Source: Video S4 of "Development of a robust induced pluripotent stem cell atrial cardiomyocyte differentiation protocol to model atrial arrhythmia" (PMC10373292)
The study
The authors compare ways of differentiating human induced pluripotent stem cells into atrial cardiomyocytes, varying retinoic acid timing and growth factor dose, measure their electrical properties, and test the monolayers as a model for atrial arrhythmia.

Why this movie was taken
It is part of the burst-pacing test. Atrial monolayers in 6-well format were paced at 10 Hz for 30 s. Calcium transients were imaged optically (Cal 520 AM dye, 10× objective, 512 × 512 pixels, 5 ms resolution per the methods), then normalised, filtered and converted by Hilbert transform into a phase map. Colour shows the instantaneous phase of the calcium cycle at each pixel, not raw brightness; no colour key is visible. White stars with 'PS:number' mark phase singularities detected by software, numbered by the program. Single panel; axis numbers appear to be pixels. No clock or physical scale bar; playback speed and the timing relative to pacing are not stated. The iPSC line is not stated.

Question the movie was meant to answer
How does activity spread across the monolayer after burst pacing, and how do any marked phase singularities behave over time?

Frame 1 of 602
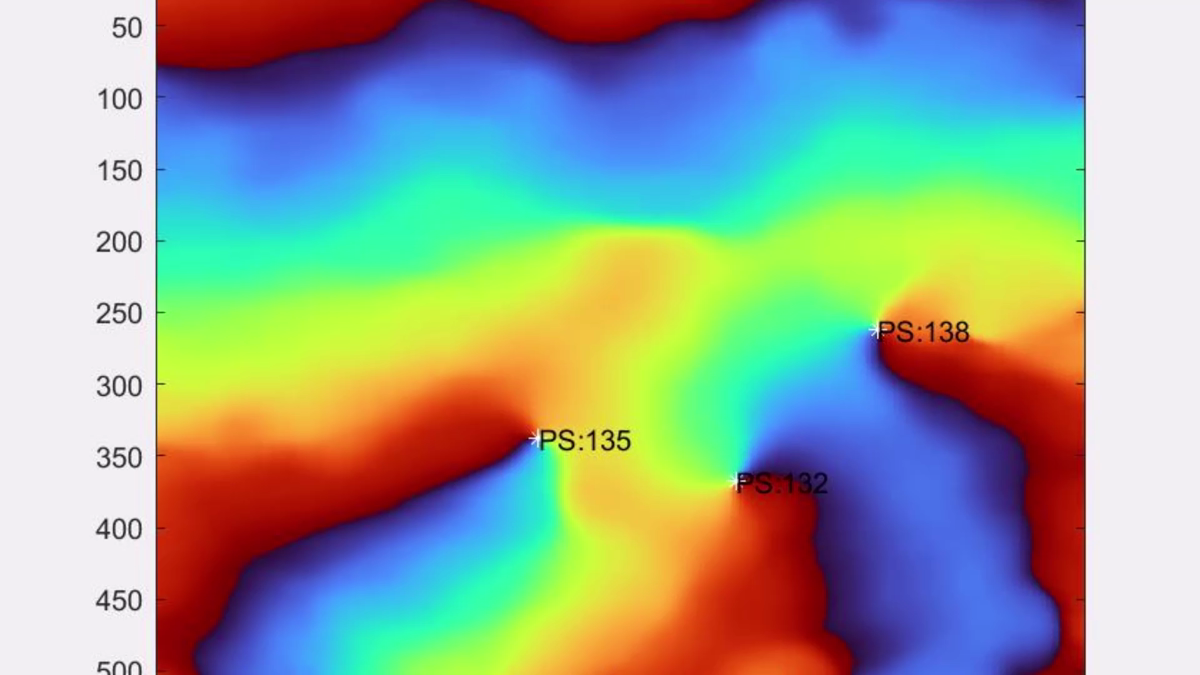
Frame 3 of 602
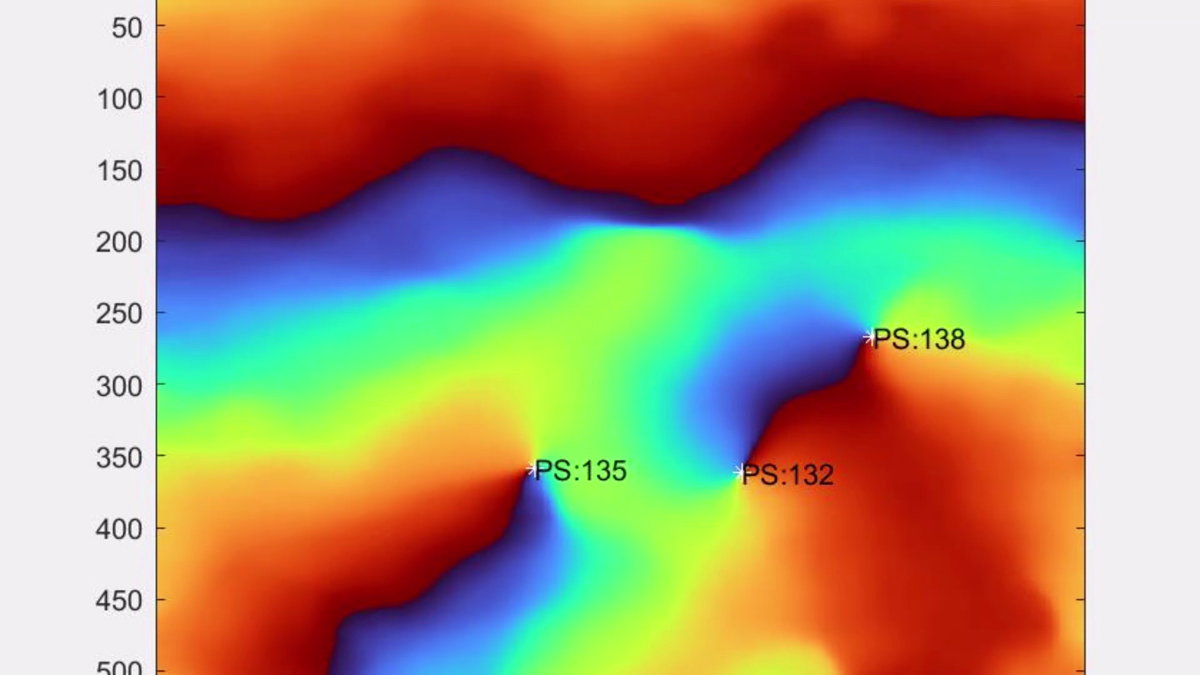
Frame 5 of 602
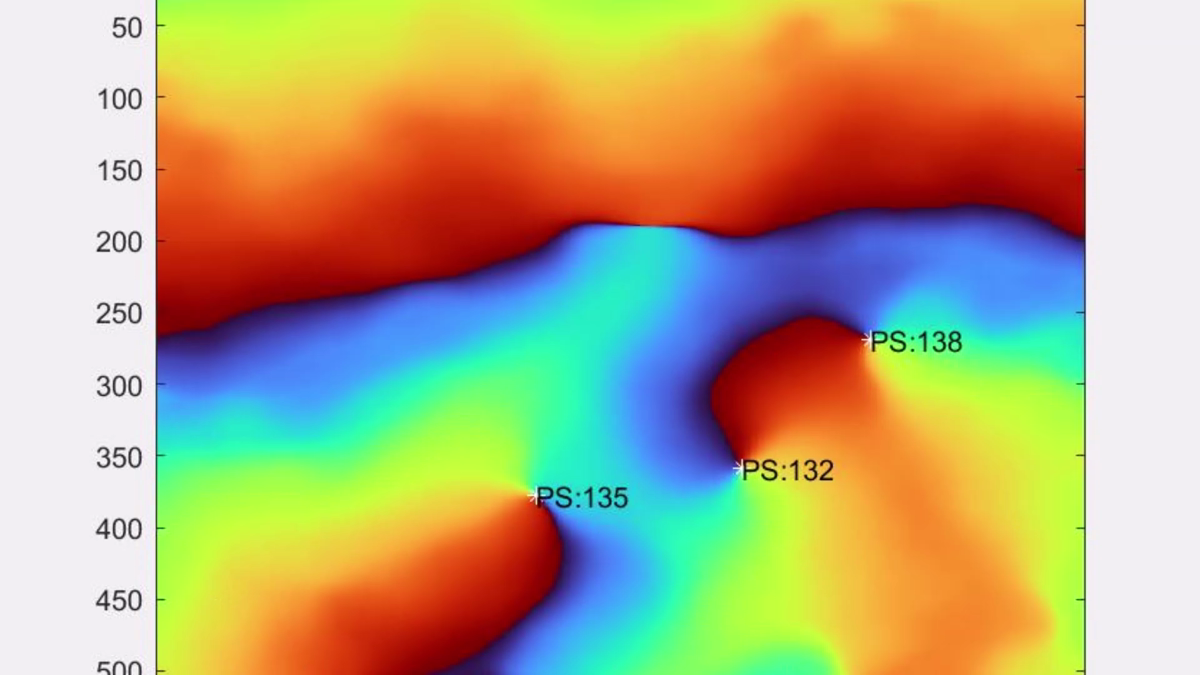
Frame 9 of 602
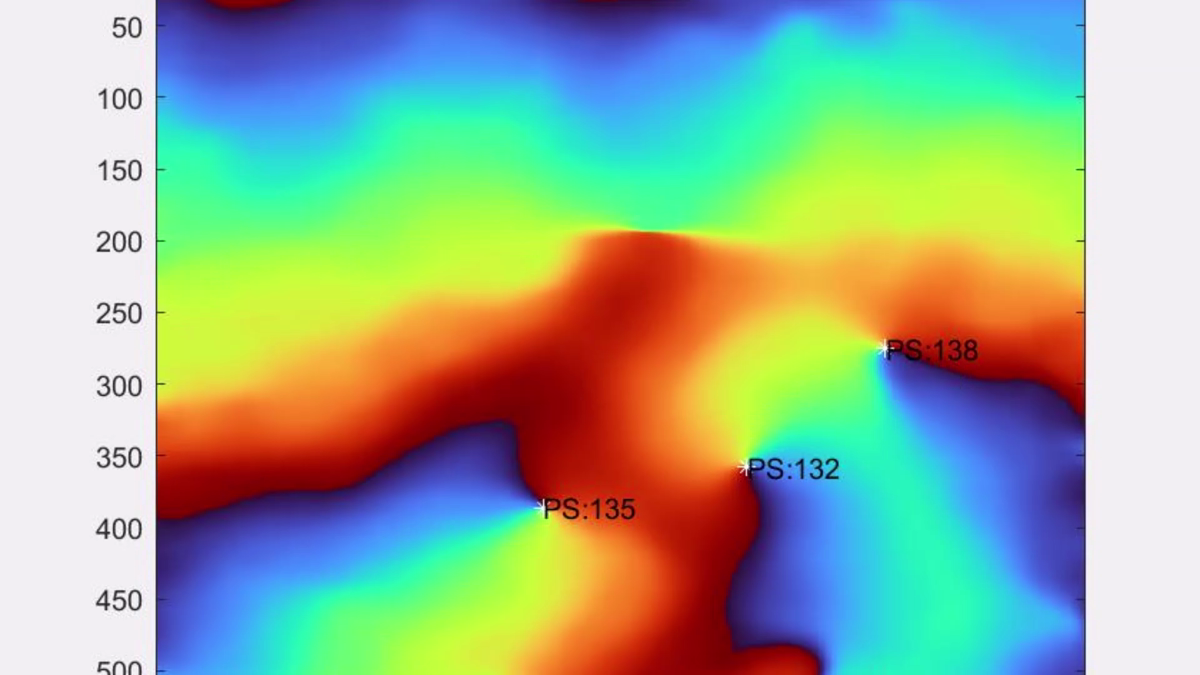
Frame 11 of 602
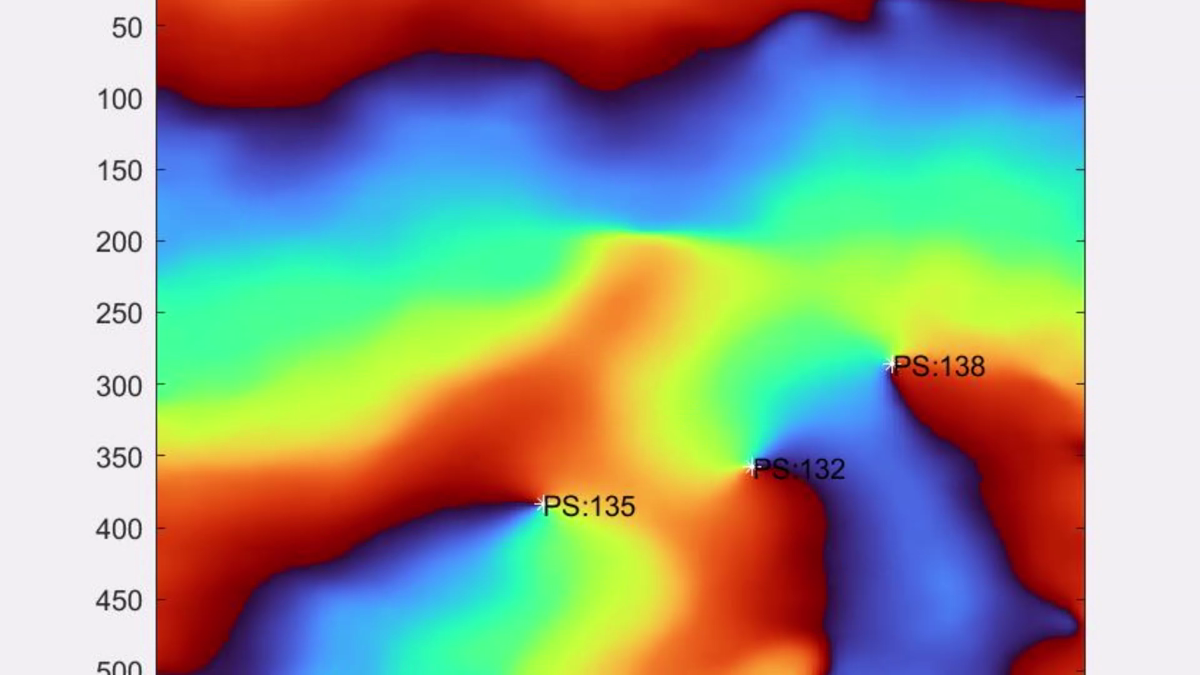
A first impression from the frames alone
Rotors pass through in a steady rhythm, about one counter-rotating pair per six cycles. The notes describe replacement but not its timing. I interpolated between sampled frames to find when counterclockwise tips descend past one level (the movie's own axis tick 350). They pass near frames 1 (PS:135), 62 (PS:171/187), 102 (PS:199), 168 (PS:206), 223 (PS:251), 286 (PS:333), 348 (PS:381), 387 (PS:391), 455 (PS:402), 514 (PS:432) and 571 (PS:494). Intervals are roughly 40-68 frames, averaging about 57, or six cycles of about 9.5 frames. Clockwise tips on the right flank (PS:168, 189, 213, 252, 311/354, 301, 392, 405, 480, 516) pass at a similar mean interval, with less certain identities. Random wavebreak should give scattered intervals. A repeatable interval suggests a slower rhythm built on the re-entry, such as gradual loss of recovery until conduction fails once. That mechanism is inference; the times are approximate readings.

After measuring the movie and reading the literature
Rotor tips pass at a two-rhythm beat
In one recorded sheet of human atrial heart cells, a central strip beats more slowly than its neighbours and falls a full beat behind about every six beats; each time, one spiral-wave tip passes down each side of the strip, about ten per side in the movie, at fairly regular intervals low in the sheet but not near where the tips form.

The first reader saw spiral-wave tips pass down the sheet in a steady rhythm. In the lower sheet that holds; near where the tips form it does not. This is one event in one well, with no second multi-rotor well to repeat it.

I recovered the phase at each pixel and found tips by topological charge. Of 21 long tips low in the sheet, 9 of 9 of one sign keep to the right border and 12 of 12 of the other to the left or centre; 19 descend. Counting passages without a tracker gives all 11 of the reader's left-route times within about 10 frames. At axis 400 ten tips pass on each side, every 58.7±8.1 and 57.8±8.6 frames, far too evenly for chance. An automatic version agrees at 389 and 412, with 10 of 10 forward and none backward on each side. Higher up, at 230-252, intervals scatter and are at best weakly different from chance, and some tips move back. Left and right passages nearly coincide for 7 of 10, then drift apart.

The reason for the rhythm is that the sheet is not beating at one rate. Both flanks beat every 9.00 frames; a central strip below y about 190 beats every 10.75. Two such rhythms slip by a whole cycle every 55 frames, and each slip must be carried by a tip along each border. That equality is topological, so it explains the count rather than testing it.

The phase software did not create this. Video S2 is the raw recording of the same event. Filtered independently, it shows the same strip, and lower-left passages agree within a few frames. Flank waves visibly end at the strip's edges. The one comparison well, with two stationary rotors, has a single rate and no passing tips.

What sets the slower rate is untested. The strip begins at a dim, non-flashing bar. Its lag grows beat by beat, with brief 1:1 capture, as the reader's gradual-failure idea predicts, but its cycle length depends on lag at only four of six sites, and waves inside it often run upward. A weakly coupled slow source remains possible. Recovery was not measured.

The paper reports >500 transient, migrating singularities; I found no timing or frequency map in it. Break-up into frequency domains when tissue cannot follow a fast driver is established (PMC3465829). What remains new is small: the sign and timing of tips along such borders in a human stem-cell sheet.

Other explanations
1. Random wavebreak (Poisson): rejected for passages in the lower sheet, p≤1e-5 at the best levels. NOT rejected where tips form, axis 230-252 (p 0.015-0.24), so initial break-up may be irregular and only the later passage even. <3% for the lower passages.
2. Processing artefact: rejected for the main rhythm, since raw S2 with my own filter gives the same domains and times. Around S4 frames 27-45, 109-117, 233-243 and 263-271 the flank phase step becomes non-uniform; for the parts S2 covers (to frame 237) raw flank waves stay steady, so some short-lived labels there are probably artefact. About 3%.
3. Strip as an independent slow source (own re-entry or automaticity), weakly coupled: about 35%. For: near-linear lag, upward waves in the strip at S4 frames about 60-170, no lag dependence at 2 of 6 sites. Against: short 1:1 capture and lag-dependent cycles at 4 of 6. Gives the same passage rhythm.
4. Shedding from the non-flashing bar alone: the bar may seed breaks, but the rate difference continues to the field edge. About 10% as sole cause; not tested.
5. Aliasing or repeated frames: no duplicates among kept frames; S2 at every frame has the same periods. <2%.

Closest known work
Nearest: PMC3465829 (opened in passages), a review of dominant-frequency mapping. Same: tissue unable to follow a fast driver 1:1 breaks waves into sharply bounded frequency domains (fibrillatory conduction). What is left as new: a human iPSC atrial monolayer, and the timing and sign of tips along the domain borders, in one event.
PMC7841497 (opened in passages): singularity inter-formation times in AF are exponential. Differs: it counts formations, I count passages of tips past a level. Near formation my data are also not clearly more regular than chance, so there is no direct contradiction.
PMC4850202 (passages): fibrillatory conduction in general.
PMC12823853 (passages): charge conservation for atrial singularities; no frequency-difference rule in the passages read.
PMC12669194 (passages): wave-event tracking in monolayers; nothing on this.
PMC9486478, PMC6251188: abstract openings only.
Samie 2001, Zaitsev 2000 and Berenfeld 2002 (border block in whole hearts) were not opened; the first two are recalled leads.

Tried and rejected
- Regularity at every level: failed near the tips' origin, axis 230-252.
- Simple Wenckebach conduction from above across the bar: waves in the strip often run upward.
- One beat of 9.5 frames: a mixture of 9.0 and 10.75.
- Linked tracks as main counter: they fragment (42 long of 259), so slips were counted instead.
- Strict left-right pairing: holds for 7 of 10, lost after about frame 440.
- Right passages at axis 458: unusable.
- Real-time conversion: playback rate unstated, and 5 ms per frame would imply about 22 Hz.
- S2 frames after S4 frame about 230: filter edge.
- Two further searches refused, limit reached.

